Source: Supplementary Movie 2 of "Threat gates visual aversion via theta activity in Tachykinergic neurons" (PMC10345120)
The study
The authors give air puffs to tethered adult Drosophila as a mechanical threat, and test how this affects behaviour towards visual objects and what brain neurons expressing the neuropeptide tachykinin (Tk) do in it.

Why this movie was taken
It is an example two-photon calcium recording from the cell bodies of one cluster, the Tk-GAL4(2) ∩ Vglut neurons, in the superior medial protocerebrum of a living fly. The cells express a GCaMP calcium sensor (jGCaMP7f or GCaMP6s; which one is not stated for this movie). Fluorescence F is in pseudocolour, arbitrary units, blue low to red high. Left: a still brain image, with a red ellipse at the approximate recording site; its blue and green are probably neuropil stain and GFP in the cells. Top right: the timeline, 5 s before, 10 s with air puffs (in the methods, ten 500 ms puffs at 1 Hz from the front), 10 s after; a red arrow marks the current time. "Puff -" appears to mean no puffs at that moment. Scale bar 5 µm.

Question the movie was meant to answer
Does calcium in these cell bodies change during the recording, and if so when, in which cells and in what direction?

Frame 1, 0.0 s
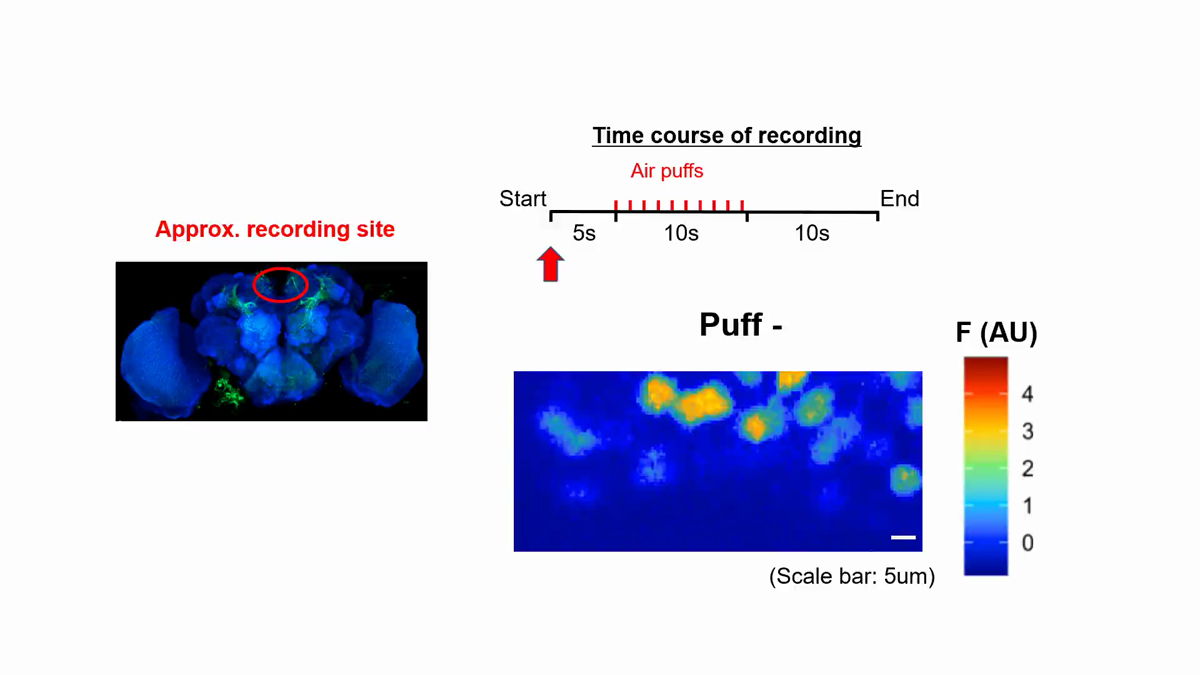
These are tachykinin-expressing neurons of a living fly's superior medial protocerebrum. Tk-GAL4(2) ∩ Vglut targeting suggests they can release both the Tk peptide and glutamate. Fly neurons are typically unipolar: the cell body sits in the brain's outer rind and sends one neurite into the neuropil, where synapses form. A soma therefore reports activity indirectly, as spikes or depolarization spread back and open voltage-gated calcium channels; calcium then binds GCaMP and raises its fluorescence. In flies generally, antennal Johnston's organ and body bristles detect air movement, and tachykinin acts on slower G-protein-coupled receptors. The experiment asks whether a mechanical threat reaches this cluster, which could then probably change how the fly treats a visual object.

The neurons are now at pre-stimulus baseline, with the puffs still 5 s away. About a dozen rounded somata, roughly 5–8 µm across, lie mostly along one side of the field, and they differ widely: a few are bright, several are intermediate and the rest barely exceed background. The colour order from soma edge to centre does not match the printed F scale, so only relative brightness can be read. The spread may reflect different resting calcium, but unequal sensor expression or depth relative to the focal plane would look the same, so each cell must be judged against its own baseline.

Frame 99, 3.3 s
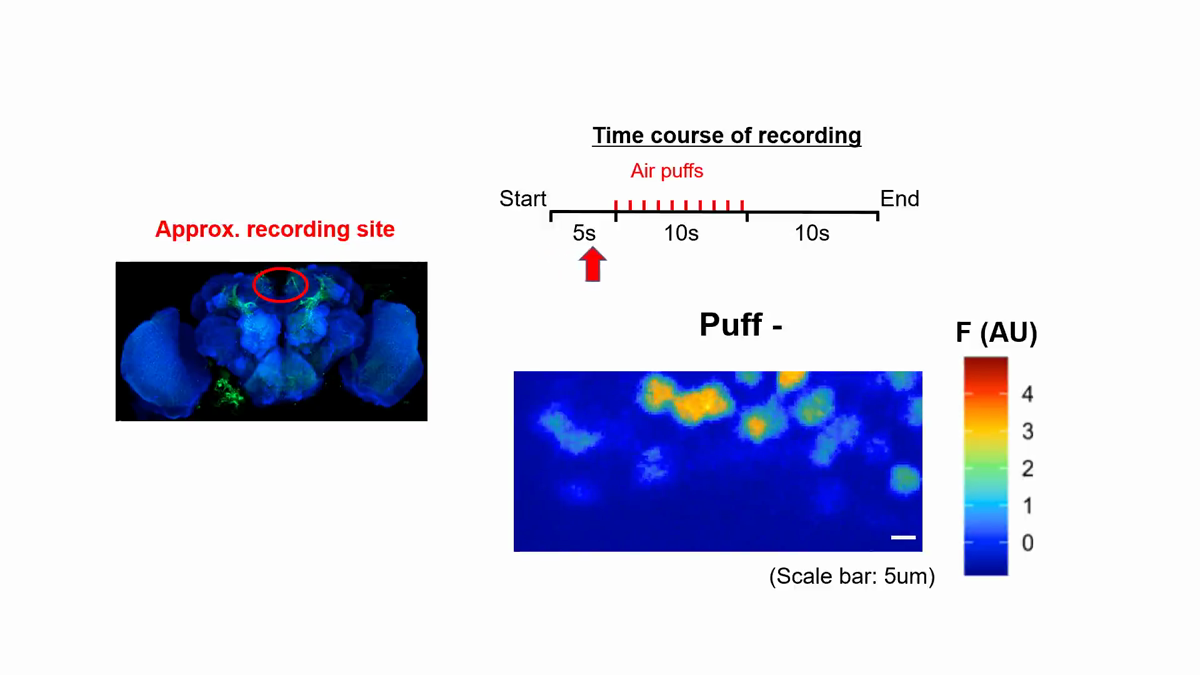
The neurons rest through the first 3.3 s, with puffs still off: no cell makes a calcium transient or changes rank. Most somata dim slowly and smoothly. The fall is clearest in the leftmost bright soma, the intermediate soma to the right of the bright group and the soma near the scale bar, and it exceeds the frame-to-frame flicker. The background does not change. Such a shared, gentle decline probably reflects early bleaching or slight focus drift, although a small fall in resting calcium would look the same.

GCaMP signals usually rise within a fraction of a second and decay over about a second or more, so a strong burst should have been visible here. Calcium entry and extrusion are therefore probably near balance in these cell bodies, although sparse spiking could go unseen at the soma. A later response must be compared with this gently falling baseline in each cell.

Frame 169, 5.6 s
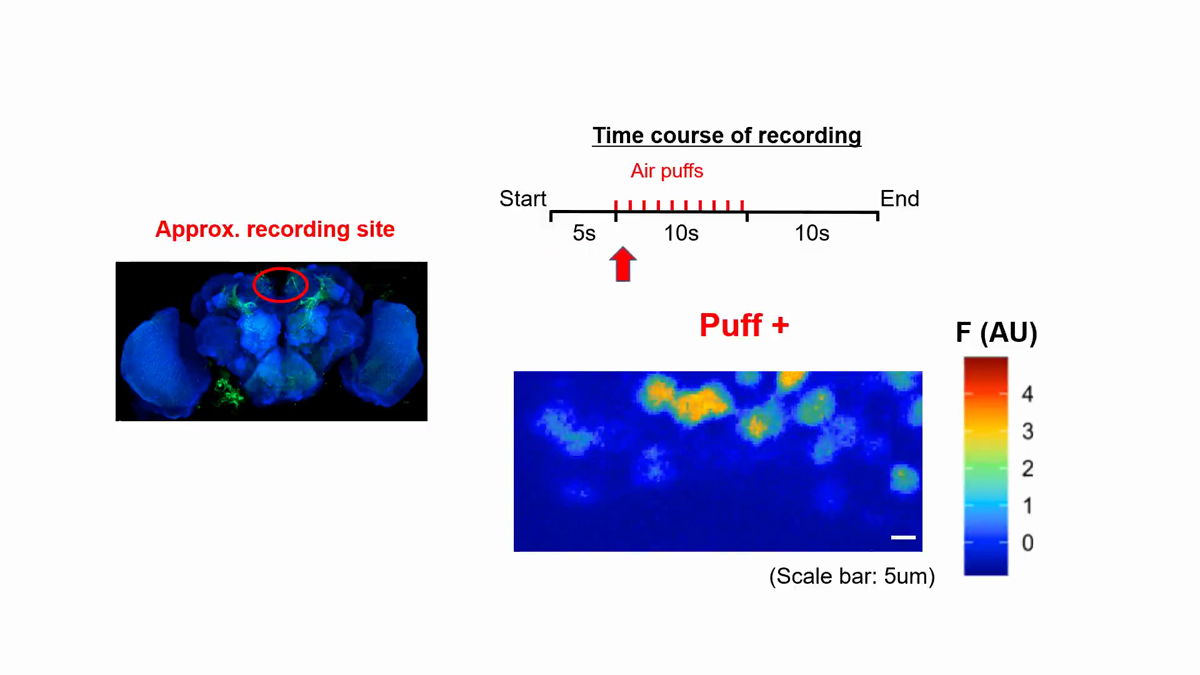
The Tk neurons have now had about half a second of air puffs by the movie's label, and their cell bodies show no calcium response yet. Every soma keeps its rank, and the bright and intermediate ones only continue the gentle dimming that began before the label changed. The faint somata flicker in outline without a gain in brightness, so this should not be read as calcium.

Mechanosensory neurons usually fire within milliseconds of an air movement, so the delay is probably not at the periphery. The signal may still have to cross several synapses, depolarize these cells and build up enough somatic calcium for GCaMP to report. If the input is weak or modulatory, it may need to sum over several puffs. With only the first puff due by this time, a slow rise, a fall or no response all remain possible.

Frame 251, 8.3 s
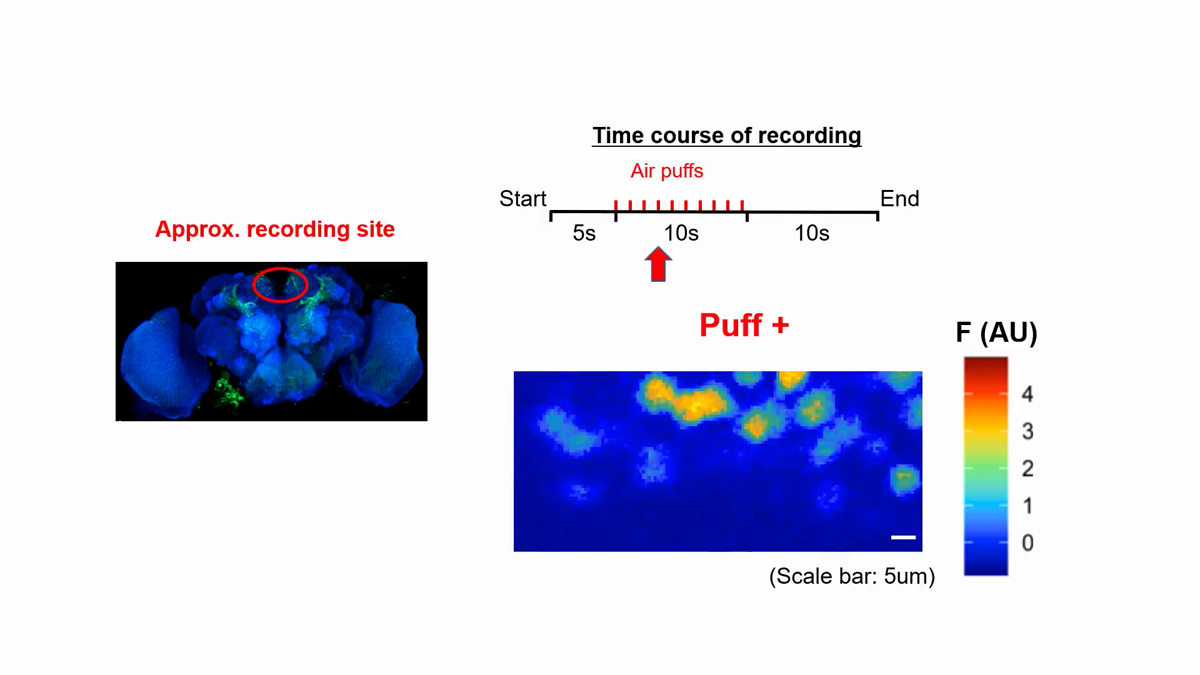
The Tk neurons begin to respond about 3.2 s after the puff label came on. Their somata stay flat or dim slightly until about 8.1 s, with no transient at any of the first three labelled puffs. Then almost every soma brightens within the same quarter-second: the leftmost bright cell, the intermediate soma and its right-hand neighbour, the left pair, the soma below the bright group, the one near the scale bar and the faintest ones. No soma clearly falls.

So abrupt and shared an onset suggests a common input switching on, rather than cells crossing different thresholds one by one. Its lateness has two readings. The cluster may need to sum several puffs, perhaps through slow recurrent or neuromodulatory drive. Alternatively, the puffs may have reached the fly later than the label shows. The rise rests on a single moment so far, and a small focus shift as the fly moves could brighten many cells at once; a sustained signal, unequal between cells, would favour calcium.

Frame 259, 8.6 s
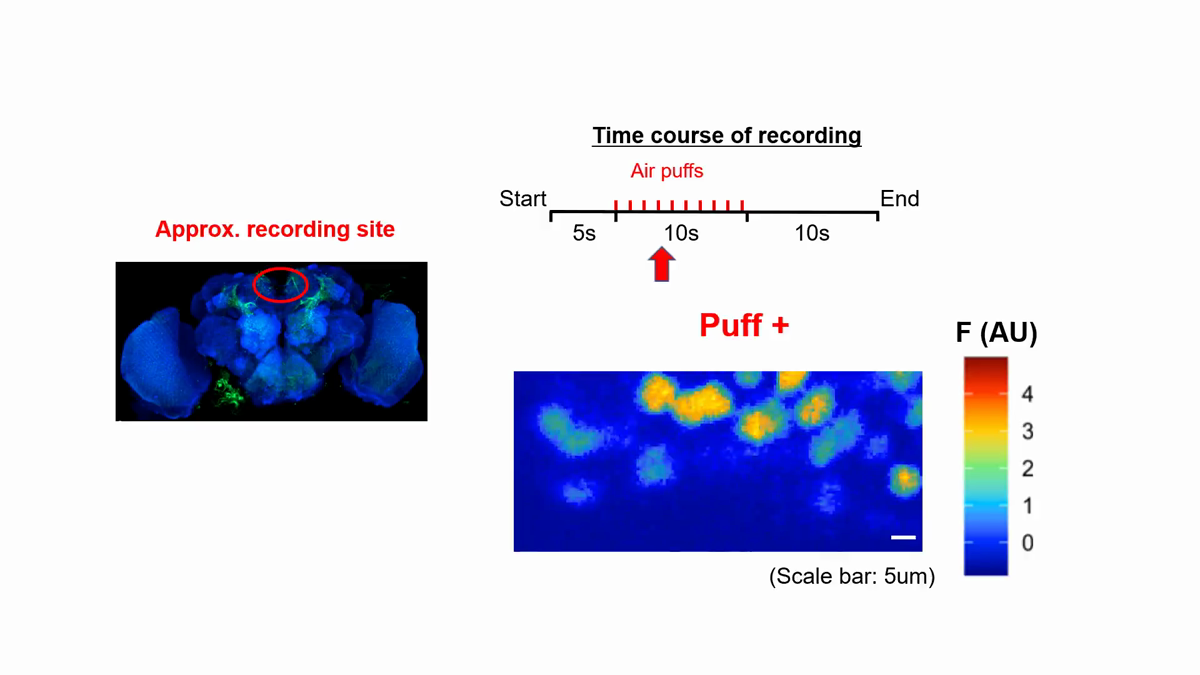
The Tk neurons keep gaining calcium, which strengthens the case for a real response. Within about a quarter-second the rise steps up across the whole cluster. The soma near the scale bar gains a bright core, the intermediate soma and its right-hand neighbour brighten over much of their area, and the left pair, the soma below the bright group and the faintest cells all climb. The leftmost bright soma responds as early and as clearly as the others. Of the second bright soma, the right half brightens while the left half, already bright, hardly changes.

The somata stay in place and the cell-free background remains dark, which favours calcium over sideways movement, although a shift in depth could still contribute. Calcium entry probably now outpaces removal across most of the cluster, as expected if these cells share one input. GCaMP's slow decay would help the signal accumulate, so the somatic rise need not mean that firing itself is still increasing.

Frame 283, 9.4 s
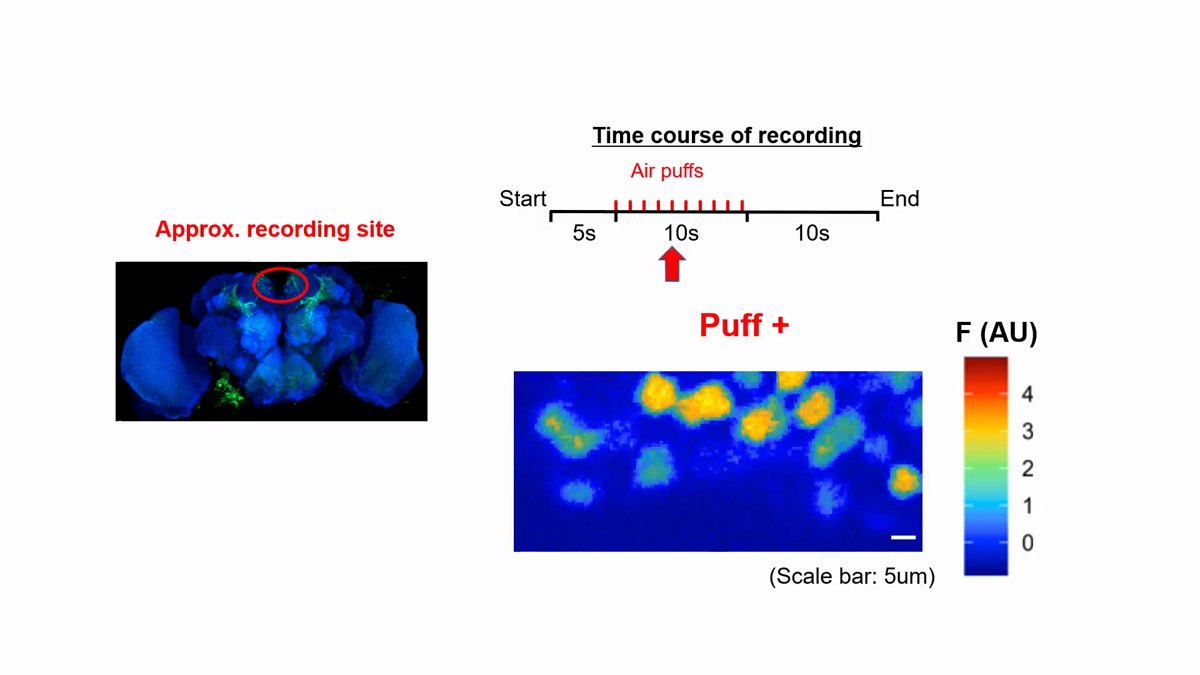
The Tk neurons continue to load calcium, but in steps rather than smoothly. The first rise slows after about 8.9 s and the dimmer somata almost level off near 9.1 s; they then start to climb again by 9.4 s. The second climb starts about 1 s after the first, close to the puff interval, so individual puffs may each be adding calcium, with GCaMP decay and slow extrusion carrying most of it over to the next.

The left pair, the elongated cells beside the right-hand bright soma and the soma below the bright group all gain clearly. The intermediate soma, its right-hand neighbour and the soma near the scale bar fill in, and the leftmost bright soma brightens further. A weak, patchy signal also strengthens between the somata, while the region farther from the cells stays dark. It probably comes from neurites or out-of-focus cells that share the response. A small depth shift could add to it.

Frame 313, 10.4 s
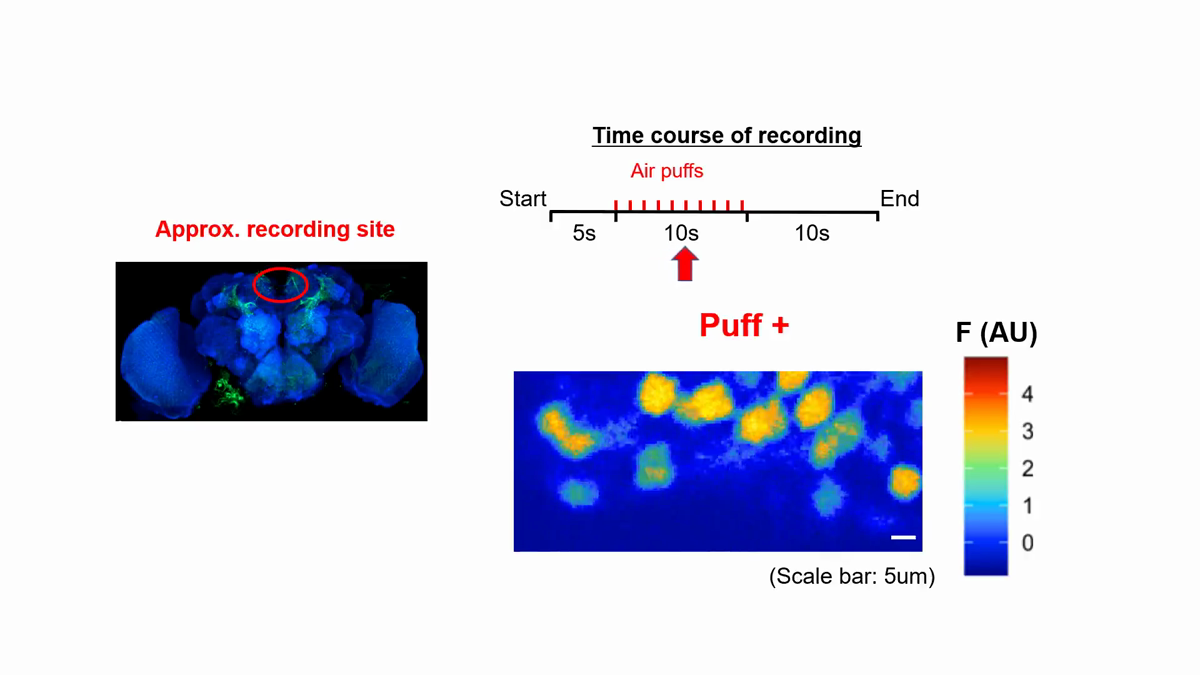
The Tk neurons load calcium in a second clear step. Between about 9.4 and 9.9 s the left pair, the elongated cells, the soma below the bright group and the faint somata all jump; most then pause or dip slightly at about 10.1 s before a third rise begins. The steps are about 1 s apart, matching the puff rate, which suggests that each puff adds calcium faster than the soma can clear it. Small puff-driven movements could contribute to the dips.

The left pair gains most and becomes bright over much of its area. The leftmost bright soma and the intermediate soma still brighten, but slowly, because they are near the top of the display range. The signal between somata strengthens, notably beside the left pair, probably from neurites or out-of-focus cells.

The left half of the second bright soma now dims while its right half stays bright, and two cells at the field's edge fade as well. Inhibition of these cells or a slow depth shift could do this.

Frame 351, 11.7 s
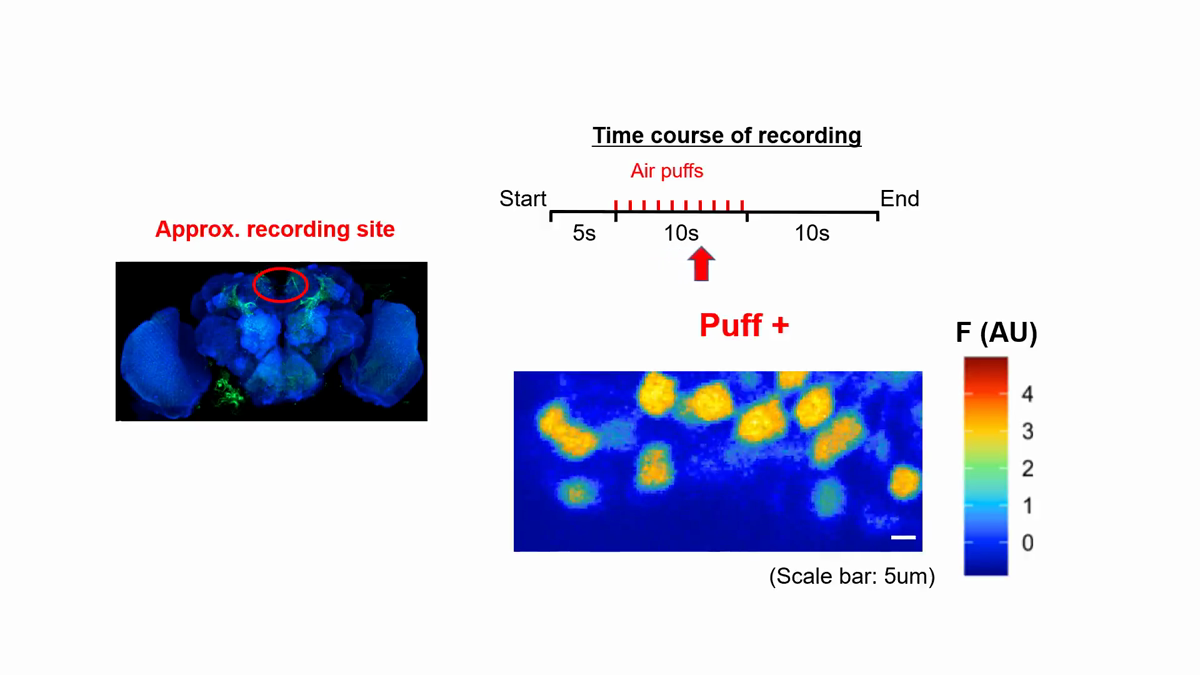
The Tk neurons complete a third step of calcium loading and make a fourth, with rises beginning near 10.1 and 11.1 s. The shared 1 s rhythm strengthens the case that each puff drives these cells and that calcium from successive puffs sums. The elongated cells beside the right-hand bright soma and the soma below the bright group become bright over much of their area, and the left pair, lower-left soma and faint somata climb too. The brightest somata change little near the top of the display range.

All these cells began to respond together, so their different times of reaching full brightness do not show staggered recruitment. Different input strength, resting level or sensor content could produce the same order, and a compressed intensity scale would exaggerate it.

The left half of the second bright soma continues to dim as its neighbours brighten, and edge cells stay reduced. That opposite change probably reflects inhibition of a separate cell or its movement out of focus; nothing here separates the two.

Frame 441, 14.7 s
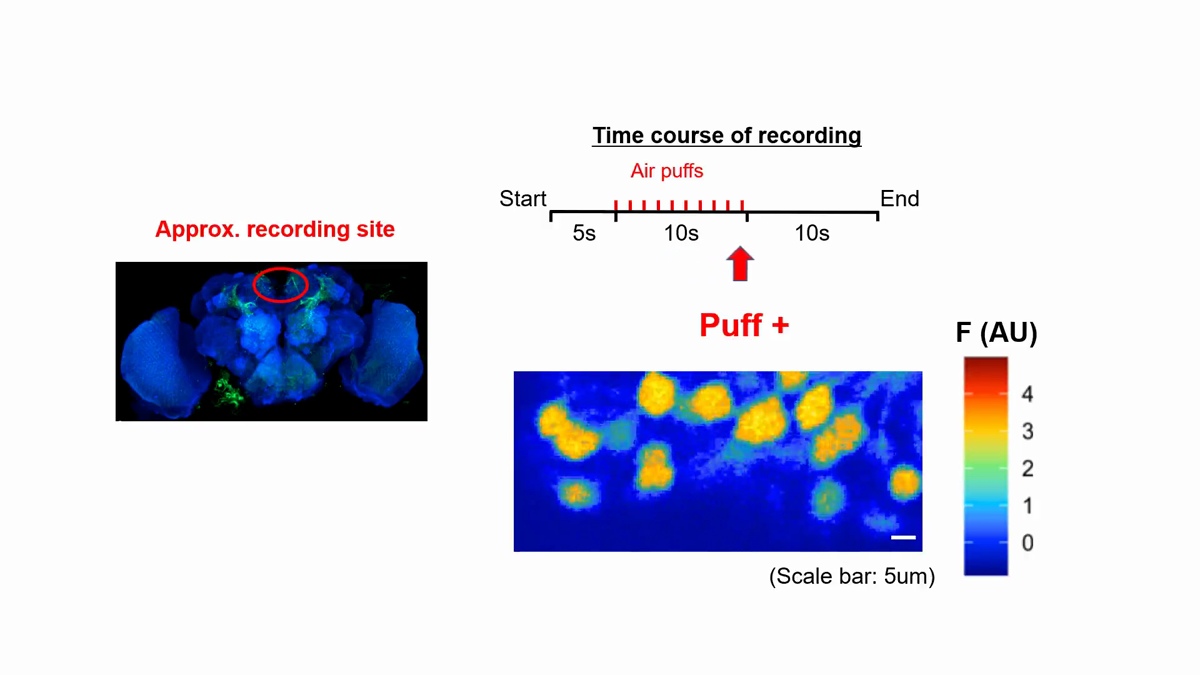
The Tk neurons are approaching a plateau, but many somata still gain calcium in small 1 s cycles. Three further rises begin near 12.1, 13.1 and 14.2 s, each after a slight dip, and they share their timing across separate cells. That makes seven rises since 8.1 s, although all ten puffs should have been delivered by the label. The lower-left soma and the faint soma below the elongated cells climb most; the soma below the bright group fills in, and another weak soma has emerged near the scale bar. The signal beside the left pair also strengthens, probably from neurites or out-of-focus cells.

The smaller net gain per cycle suggests that calcium removal is catching up with entry, with each pulse now mostly replacing what was lost since the last. In the brightest somata the display range probably hides further change.

The left half of the second bright soma and cells at the field's edge dim further. Inhibition is possible, but new cells emerging while others fade make a slow depth shift a serious alternative.

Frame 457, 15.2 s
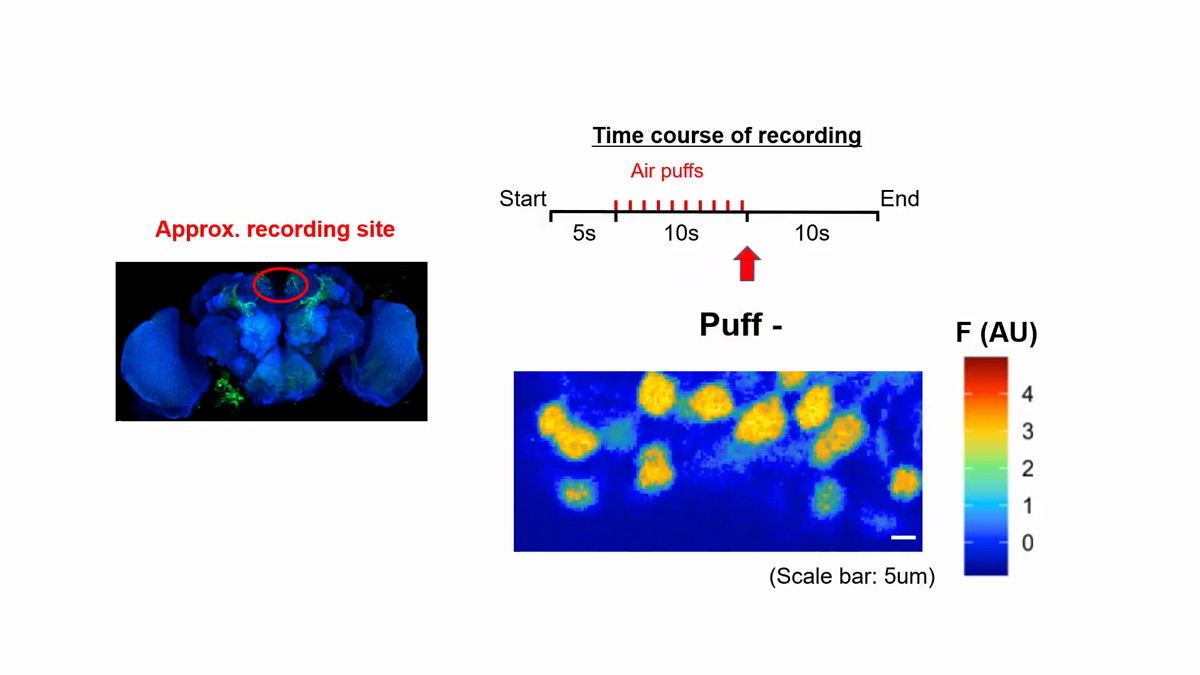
The Tk neurons keep their raised calcium as the labelled puff period ends, with no abrupt drop. The brightest somata, the left pair and the soma below the bright group hold their level, and the weak signal between somata persists. The lower-left soma, the faint soma below the elongated cells and the one near the scale bar dim slightly by 15.2 s. These dips come about 1 s after the last ones and match the same point of earlier cycles, so they are not yet a recovery.

This does not show that activity outlasts the threat. The label switched only about 0.2 s ago, and even if the last puff stopped near 14.5 s, as ten 500 ms puffs at 1 Hz would imply, GCaMP decay and slow calcium removal from the soma could carry the signal this far. If the puffs have really stopped, fluorescence should now fall and the 1 s cycles should cease.

